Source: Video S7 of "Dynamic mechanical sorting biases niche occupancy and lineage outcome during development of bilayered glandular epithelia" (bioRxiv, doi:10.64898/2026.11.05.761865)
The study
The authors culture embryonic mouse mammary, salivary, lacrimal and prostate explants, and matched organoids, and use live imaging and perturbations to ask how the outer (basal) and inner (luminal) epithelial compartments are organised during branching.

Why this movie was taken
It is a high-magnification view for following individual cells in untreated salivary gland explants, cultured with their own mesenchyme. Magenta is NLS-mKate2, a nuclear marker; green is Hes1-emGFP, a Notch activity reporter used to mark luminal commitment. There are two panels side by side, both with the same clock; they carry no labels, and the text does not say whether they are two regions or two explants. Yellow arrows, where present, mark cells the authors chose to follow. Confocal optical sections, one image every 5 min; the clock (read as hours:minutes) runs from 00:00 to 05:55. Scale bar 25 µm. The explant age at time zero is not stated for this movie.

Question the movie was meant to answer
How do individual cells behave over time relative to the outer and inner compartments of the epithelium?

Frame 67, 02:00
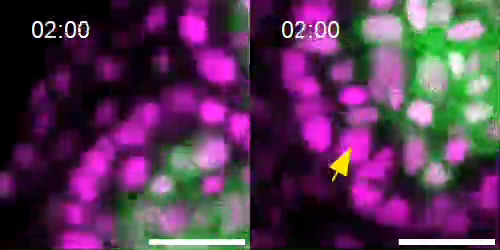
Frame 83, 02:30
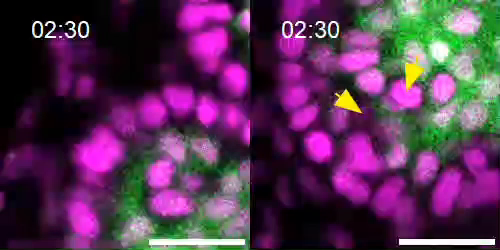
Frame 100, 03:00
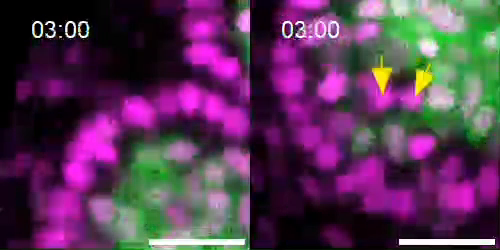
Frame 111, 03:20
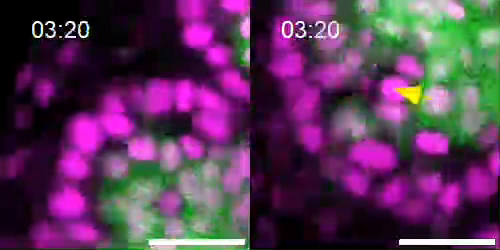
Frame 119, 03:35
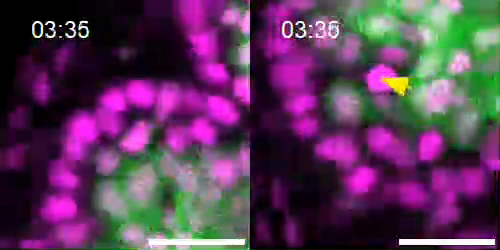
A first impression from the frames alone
A basal-origin cell stays inside for about two hours with no visible Hes1 gain, then heads back out. The frames show the marked nucleus leaving the row line (01:45-02:00) and an NLS-mKate2 dispersal at 02:05-02:20. A low-Hes1 nucleus then lies beside Hes1-high cells and moves outward from 03:35 until it touches a basal neighbour at 04:15. Inner position alone therefore does not promptly switch on the reporter. The cell may be refractory to Notch, may lack ligand contact, or may not stay long enough for emGFP to mature. That it goes back while still low fits a commitment step separate from position. Lineage across the mitosis and final reinsertion are not secure.

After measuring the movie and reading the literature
Low-Notch cell visits gland interior, lineage unproven
In one cultured mouse salivary gland, one nucleus with little Notch-reporter signal stays among inner cells for over an hour and moves back outward without clearly brightening, which the authors already report, but the movie does not show that it descends from the outer cell marked at the start or that it rejoins the outer layer.

What cannot be claimed comes first: this movie does not establish that a basal-origin cell went inside, divided and came home. Lineage across the division is shown in 0 of 1 events and return to the starting depth in 0 of 1.

Outer cells of a budding gland carry little Hes1 reporter; inner cells carry much. Does an outer cell that strays inside turn the reporter on? Video S7 is two crops of Video S5, so both panels are one explant and the sequence can be read without arrows. The nucleus marked at 01:45 starts 6-8 um from the epithelial edge and reaches about 17 um while its label disperses into a pale 13 um disc at 02:05-02:20, as in mitosis. The arrowed low-Hes1 nucleus is then 23-31 um deep until 03:55 and 16 um at 04:15. Its green/magenta ratio is about 0.2 outside, 0.24-0.33 inside and about 0.23 on the way out, against about 1 in deep luminal tissue. The small rise follows surrounding green and does not grow. A Hes1-high cell near the edge in the left panel reads 0.36-0.77. One low-reporter nucleus inside for over an hour is well supported.

Two joints are weak. At 02:20, before the disc splits, a separate nucleus already lies where the right-hand 'daughter' is arrowed at 02:25, and the pale area then keeps nearly all its signal. The nucleus followed outward may be another cell, although the bright pair at 02:45 looks like sisters. At 04:10-04:15 it reaches a basal neighbour, but one nucleus then drifts back inward to 21 um by 04:45, with ratio 0.31-0.40.

The preprint already reports the phenomenon: stable Hes1-low tracks, transient crossings, excursions up to about 170 min. Fig 1I's 'Out-In-Out' explant row is this episode with green shown alone. Matching nuclear positions puts three panels at 02:20, 02:45 and 03:10 but the one labelled t+75' at 04:25, not 04:00, and its arrow lies about 30 um from the nucleus the movie's arrows led to. The match uses hand-transcribed centres but peaks sharply.

'Inner position alone does not promptly switch on the reporter' is fair for this one nucleus and is the authors' own view. Cause is untested: refractoriness, missing ligand and reporter lag cannot be told apart. My check adds only a caution about the exemplar. A volumetric track from 02:00 to 04:45 would settle it.

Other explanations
(1) Stitched track: the nucleus followed outward is an unrelated cell entering the plane. FOR: a separate nucleus is at that spot at 02:20 before the disc splits, and the pale area persists at 02:25. AGAINST: two compact, similarly bright nuclei lie side by side at 02:45 like new sisters; no low nucleus deeper than 20 um was detected at 01:40-02:20; the nucleus at 02:20 had a higher ratio (0.49-0.58), so it may not be the same one. About 0.6. (2) Reporter lag: Notch switches on but emGFP is not yet visible. AGAINST: no upward trend over 95 min. FOR: no calibration, and the ratio is 0.31-0.40 at 04:20-04:45 if that is the same cell. About 0.35 as a contributor. (3) Refractory to Notch, or no ligand contact: not testable here. (4) Display artefact hiding a gain: magenta clips near 250, which if anything raises the ratio; green alone is 61-80 at 02:25-04:00 against about 160-190 in deep luminal pixels. About 0.05. (5) Focal drift mimicking outward motion: not testable in one plane.

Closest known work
Nearest: the source preprint 10.64898/2026.11.05.761865 (opened): same event and same claim. Left as new: only the caution that the lineage and endpoint of this exemplar are not secure and that figure and movie end on different nuclei. PMC12084385 (opened, passages): forced Notch1 activation converts adult basal cells over 6 weeks in vivo or 6 days in organoids, needs proliferation, and a daughter can move to a luminal position after mitosis. Same: division linked to inward move, slow conversion. Differs: forced Notch, no return. PMC12324399 (abstract only): basal reinsertion of daughters in intestinal organoids; different tissue, no Notch reporter mentioned. PMC10300433 (abstract only): cell motility in embryonic mammary tips. PMC7614884 (abstract only): Notch and Kras in salivary fate. Seven searches gave nothing closer; a salivary bud paper on matrix versus cell-cell adhesion recalled from memory did not come up and is untested.

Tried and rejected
Display hiding a green gain: unlikely from green-only values and the Hes1-high control. Reading the small rise inside as reporter gain: not favoured, it tracks local haze and does not build up, though a small gain is not excluded. Two panels as separate explants: rejected, both are crops of S5. Late nucleus as clearly reinserted: rejected, it stops at 16 um and one nucleus then drifts inward. Automated following after 04:45: rejected, it jumped to another nucleus. Order note: source text and Fig 1 were opened before the measurements were finished, contrary to the requested order.

